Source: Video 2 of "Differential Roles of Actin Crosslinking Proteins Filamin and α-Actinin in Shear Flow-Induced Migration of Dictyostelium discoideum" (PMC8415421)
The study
The authors apply fluid flow to single, vegetative Dictyostelium discoideum amoebae and test whether the actin crosslinkers filamin (ddFLN) and α-actinin take part in sensing or transmitting this mechanical stimulus.

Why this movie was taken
It compares cells with and without filamin. Both cells are from a filamin-null strain and express RBD-GFP, the Ras-binding domain fused to GFP, which binds active Ras; its distribution in the cell reports where Ras is active. Left, labelled ddFLN: a cell given back mCherry-tagged filamin. Right, labelled vector: a cell with empty vector. Only the GFP signal is shown, in greyscale, by epifluorescence with a 63x objective. Frames are 3 s apart, 20 in all; the clock (min:s) runs from -00:12 to 00:45. Flow at 12 dyn/cm2 is applied for 2 s at time 0, from right to left. The focal plane can shift slightly just after the flow. No scale bar is given.

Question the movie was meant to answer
Does the distribution of the Ras sensor change after a brief pulse of flow, and does this depend on filamin?

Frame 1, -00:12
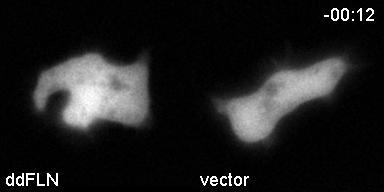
Two vegetative amoebae are at rest before the flow, with Ras activity low or too diffuse to stand out at the cell edge. Ras is a small GTPase anchored at the plasma membrane; when a stimulus loads it with GTP, it binds effectors that promote actin assembly and protrusion. RBD-GFP binds only that active form, so it stays in the cytosol while Ras is off and should move from cytosol to cortex where Ras turns on. Filamin, a flexible dimer, crosslinks actin filaments into a network that could carry force or scaffold signalling. The 2 s pulse therefore asks whether a mechanical push activates Ras, on which side, and whether filamin is needed.

In both cells the sensor fills the cytoplasm, with no continuous bright rim, and is excluded from small darker spots, probably vacuoles. The filamin-rescued cell is broad, with a curved arm around a notch; its brighter centre and lower lobe are probably thicker cytoplasm, since epifluorescence sums signal through depth, though local Ras activity cannot be excluded. The filamin-null cell is elongated, with rounded lobes at its ends and faint thin extensions, so losing filamin has not stopped it from spreading or extending protrusions. One frame cannot show which way either cell is moving.

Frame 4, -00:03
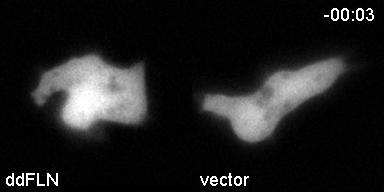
Both cells are remodelling their actin cortex spontaneously before any flow arrives. The filamin-null cell pushes out a new blunt pseudopod from the end that will face downstream. The short, dim projection there lengthens and fills with sensor mostly between -12 and -6 s, then nearly stalls. Actin polymerization probably drives it, with cytoplasm following; neither is labelled. Filamin is therefore not essential for protrusion here. The tip carries at most a faint, brief edge signal at -6 s, too weak to establish local Ras activation.

The filamin-rescued cell draws its upstream edge in slightly and its arm narrows to a point, while the centre and lower lobe brighten steadily. Cytoplasm probably piles up there as the cell contracts and thickens; without a bright rim, this is not evidence of cortical Ras activation.

This is the baseline: the null cell already has a downstream protrusion, so its later presence alone cannot be credited to flow.

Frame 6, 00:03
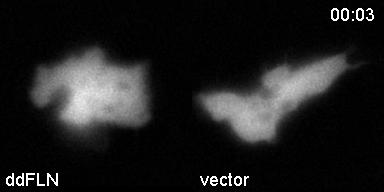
The 2 s push deforms both cells, and no Ras activation can be made out at either cortex yet. Outlines are almost unchanged at time 0 and the remodelling appears by 3 s, when the pulse has ended. The filamin-rescued cell's thin downstream arm becomes broad and blunt, so shear probably spread it along the substrate. Its bright mass dims and its whole outline softens; this is mostly a shift in focus, which would also hide a thin sensor rim.

The filamin-null cell widens its downstream projection, its round lower lobe flattens, and a cleft deepens beside its upper lobe. Its upstream end stays in place with thin processes more visible, probably filopodia or retraction fibres, so adhesion there seems to have held.

Filamin is therefore not needed for the cell to deform under flow. The null cell, which is less blurred, keeps its sensor in the cytosol. Only about a second has passed since the pulse ended, and the rescued cell is out of focus, so it is too early to compare Ras responses.

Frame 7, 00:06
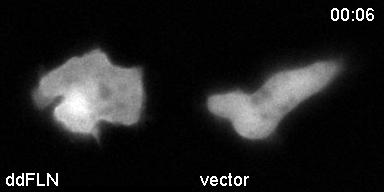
Ras most likely switches on at the filamin-rescued cell's cortex now, about 4 s after the push ended, while the filamin-null cell shows no matching change. In the rescued cell RBD-GFP forms a thin line along the upper, upstream and lower margins and the edge facing the notch, so the response is spread around the cell and not confined to one side. Its cytosol dims at the same time: typical interior signal is about 18% below its value at time 0, although the whole-cell signal is unchanged. That is what sensor moving from cytosol to membrane would do. The cell also covers about 9% more area than at time 0, so thinning explains part of the dimming. The focus is sharper here, but the rim is stronger than sharpening alone would give; folded membrane remains possible. A thin spike now stands out below the lower lobe.

The filamin-null cell shortens and rounds its downstream projection, smooths over the cleft by its upper lobe, and no longer shows thin upstream processes, though that end is blurred. Cortical contraction, probably by myosin II, would explain the rounding. Its interior signal barely changes and it has no rim, so it reshapes without visible Ras recruitment.

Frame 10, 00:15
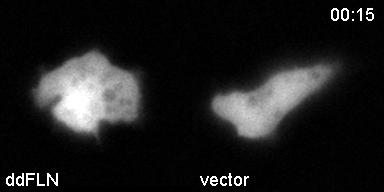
The filamin-rescued cell switches its Ras response off and draws back from its spread shape. The sensor rim weakens at 9 s and is lost by 12 s, and over the same seconds the typical interior signal climbs back, reaching nearly its value at time 0 by 15 s. RBD-GFP is therefore probably leaving the membrane for the cytosol as Ras is inactivated. The cell's area also returns to its pre-flow value: the upstream margin draws in and the notch between the upper peak and upstream corner fills out. The bright mass spreads and intensifies, mostly between 9 and 12 s, so contraction, probably by myosin II, may be pushing cytosol into a taller centre as well. Sensor release and thickening cannot be separated without a volume marker.

A small bright patch appears on the downstream edge of the lower lobe at 9 s and is gone by 12 s. It could be a last site of active Ras, but it lasts only one frame.

The filamin-null cell draws in its downstream projection and, slightly, its dim upstream end. Its sensor remains cytosolic throughout, so it contracts without visible Ras recruitment.

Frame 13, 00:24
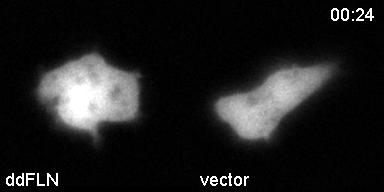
The filamin-rescued cell continues to contract and round up, with no Ras activation resolved at its cortex. Its downstream arm shortens and the notch beneath it becomes shallower, while the bright mass spreads into the upstream half, where the vacuoles stand out less. Myosin II contraction is probably still pushing cytosol into a thicker cell body. The thin process below the lower lobe broadens by 24 s; it may be a retraction fibre taking in cytoplasm or a small new protrusion, and it has no enriched edge.

The filamin-null cell draws in its downstream projection slightly, mostly between 18 and 21 s, and its lower lobe develops a small corner. Its upstream end holds its position, probably through adhesion, and its sensor stays cytosolic.

With the flow more than 20 s past, the cells differ mainly in contraction and thickening. A weak cortical signal in the rescued cell could be masked by its bright interior.

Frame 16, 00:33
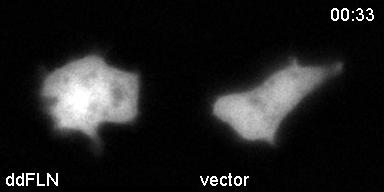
The filamin-rescued cell stops rounding up and seems to relax, while neither cell shows Ras activation at its cortex. Its bright mass shrinks and dims, mostly by 33 s, and the underside of its lower lobe changes from rounded to flatter, with a corner that is sharpest at 30 s. Cytosol is probably flowing back out of the thick centre as contraction eases. The process below broadens at its base and lengthens, so it is taking in cytoplasm, but its tip has no sensor enrichment. The downstream arm still draws in a little.

The filamin-null cell narrows its upstream end into a thin process with a small knob at the tip, and a spike grows from its upper edge from 27 s. Its lower corner sharpens between concave margins, which suggests cortical tension pulling between adhesions. The downstream lobe edges forward slightly and stays blunt, so the upstream end may be becoming a tail, though whole-cell movement is not yet clear.

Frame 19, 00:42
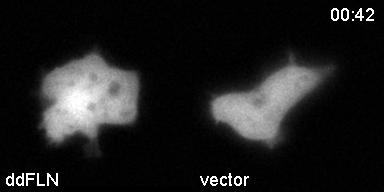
The filamin-rescued cell has switched from contracting to spreading, and it does so without visible Ras activation at its cortex. Its lower downstream corner first puts out a small, dim point at 36 s, which extends by 39 s and fills into a blunt lobe by 42 s. Actin probably pushes out a thin protrusion before cytoplasm follows. The process below widens at its end into a dim, fan-like sheet, so it now looks more like a protrusion than a retraction fibre. The bright mass shrinks further and vacuoles stand out, which fits a flattening cell, though sharper focus may contribute. Neither new edge is enriched in sensor, but thin sheets could hide a weak signal.

The filamin-null cell draws in its upstream process, which dims and loses its knob by 39 s, while its downstream lobe advances slightly and broadens. This supports the idea of a tail retracting behind a slow front. Its upper spike lengthens, then fades. Its sensor stays cytosolic.

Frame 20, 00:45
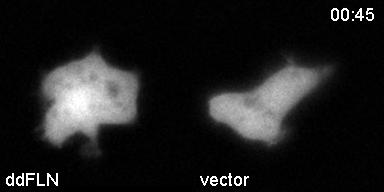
The filamin-null cell keeps advancing slowly as the movie ends, and neither cell shows Ras activation at its cortex. Its downstream lobe edges forward with a smooth, blunt front, and the small spur beneath it is gone. The upper spike fades further and the upstream process stays dim and thin. Actin assembly probably drives the front, but the cell was already protruding this way before the flow, so flow need not have set the direction.

The filamin-rescued cell changes little: its upper peak sharpens to a point, the process below remains dim and broad at its end, and the new lower lobe keeps its position. Its vacuoles are less distinct, probably from softer focus.

At 45 s, the sensor is mostly cytosolic in both cells, as before flow. The one convincing sign of Ras activation was in the rescued cell at 6 s, when a rim appeared as its cytosol dimmed; it had faded by 12 s and did not return. The null cell never matched it. A brief filamin-dependent response fits that difference, but one pair of cells cannot establish it.

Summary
Ras, a membrane GTPase, promotes actin assembly when active, and RBD-GFP should then leave the cytosol for the cortex. Filamin crosslinks actin and could help carry mechanical force to this pathway.

Before flow (-12 to -3 s), the sensor was cytosolic in both cells, and the filamin-null cell was already extending a downstream pseudopod. By 3 s, just after the pulse, both cells had changed shape: the rescued cell's downstream arm broadened, and the null cell widened its projection and formed a cleft.

At 6 s a thin sensor rim lined several sides of the rescued cell while its typical interior signal was about 18% below its value at time 0, with whole-cell signal unchanged. The rim was gone by 12 s, and the interior nearly recovered by 15 s as the cell drew back to its pre-flow area. The rescued cell contracted further until about 24 s, relaxed by 33 s and put out new protrusions by 42 s. The null cell showed neither rim nor interior drop; it shortened its projection, then advanced slowly downstream while its upstream end thinned like a tail. At 45 s the sensor was mostly cytosolic in both.

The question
For these two cells, the answer is probably yes to both parts. After flow the rescued cell recruited RBD-GFP to its cortex, clearest at 6 s and fading by 12 s, with cytosolic loss and recovery to match. The rim was not confined to the upstream or downstream side. The null cell changed shape but its sensor stayed cytosolic. This fits a brief Ras response to force that needs filamin. In the same study's folic acid movie, filamin-null cells do form sensor-rich edges, so the null strain can activate Ras and report it; the deficit may be specific to the mechanical stimulus. Limits remain: the rescued cell was out of focus at 3 s, so the onset is uncertain; its spreading by about 9% accounts for part of the interior dimming; and sharper focus helps the rim, though it does not explain all of it. With one cell of each kind, the movie cannot establish filamin dependence; cortex-to-cytosol ratios from many cells are needed.

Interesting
1. The rescued cell shrank by about 12% in area from 6 to 24 s, the null cell by about 6%. Much of the rescued cell's change undid its spreading after flow: compared with time 0, the losses by 24 s were about 5% and 8%. The movie therefore does not show that filamin strengthens contraction; it may instead affect how far a cell spreads and recovers. Confidence is low. Imaging labelled myosin II with a volume marker, with and without flow, would test this.

2. The null cell bent and formed a cleft by 3 s, then smoothed over by 6 s. A cortex without filamin may deform more easily yet still recover through elasticity or contraction. Confidence is low, because its shape and pre-existing pseudopod differed from the rescued cell's. Micropipette aspiration and shape measurements across many cells would test it.

3. Both cells extended protrusions without visible sensor enrichment: the null cell before flow, the rescued cell at 36–42 s. Protrusion may need little active Ras, or thin edges may hide it. The lack of visible enrichment is fairly clear, the cause is not. TIRF imaging of RBD with an actin marker and Ras inhibition would separate these.

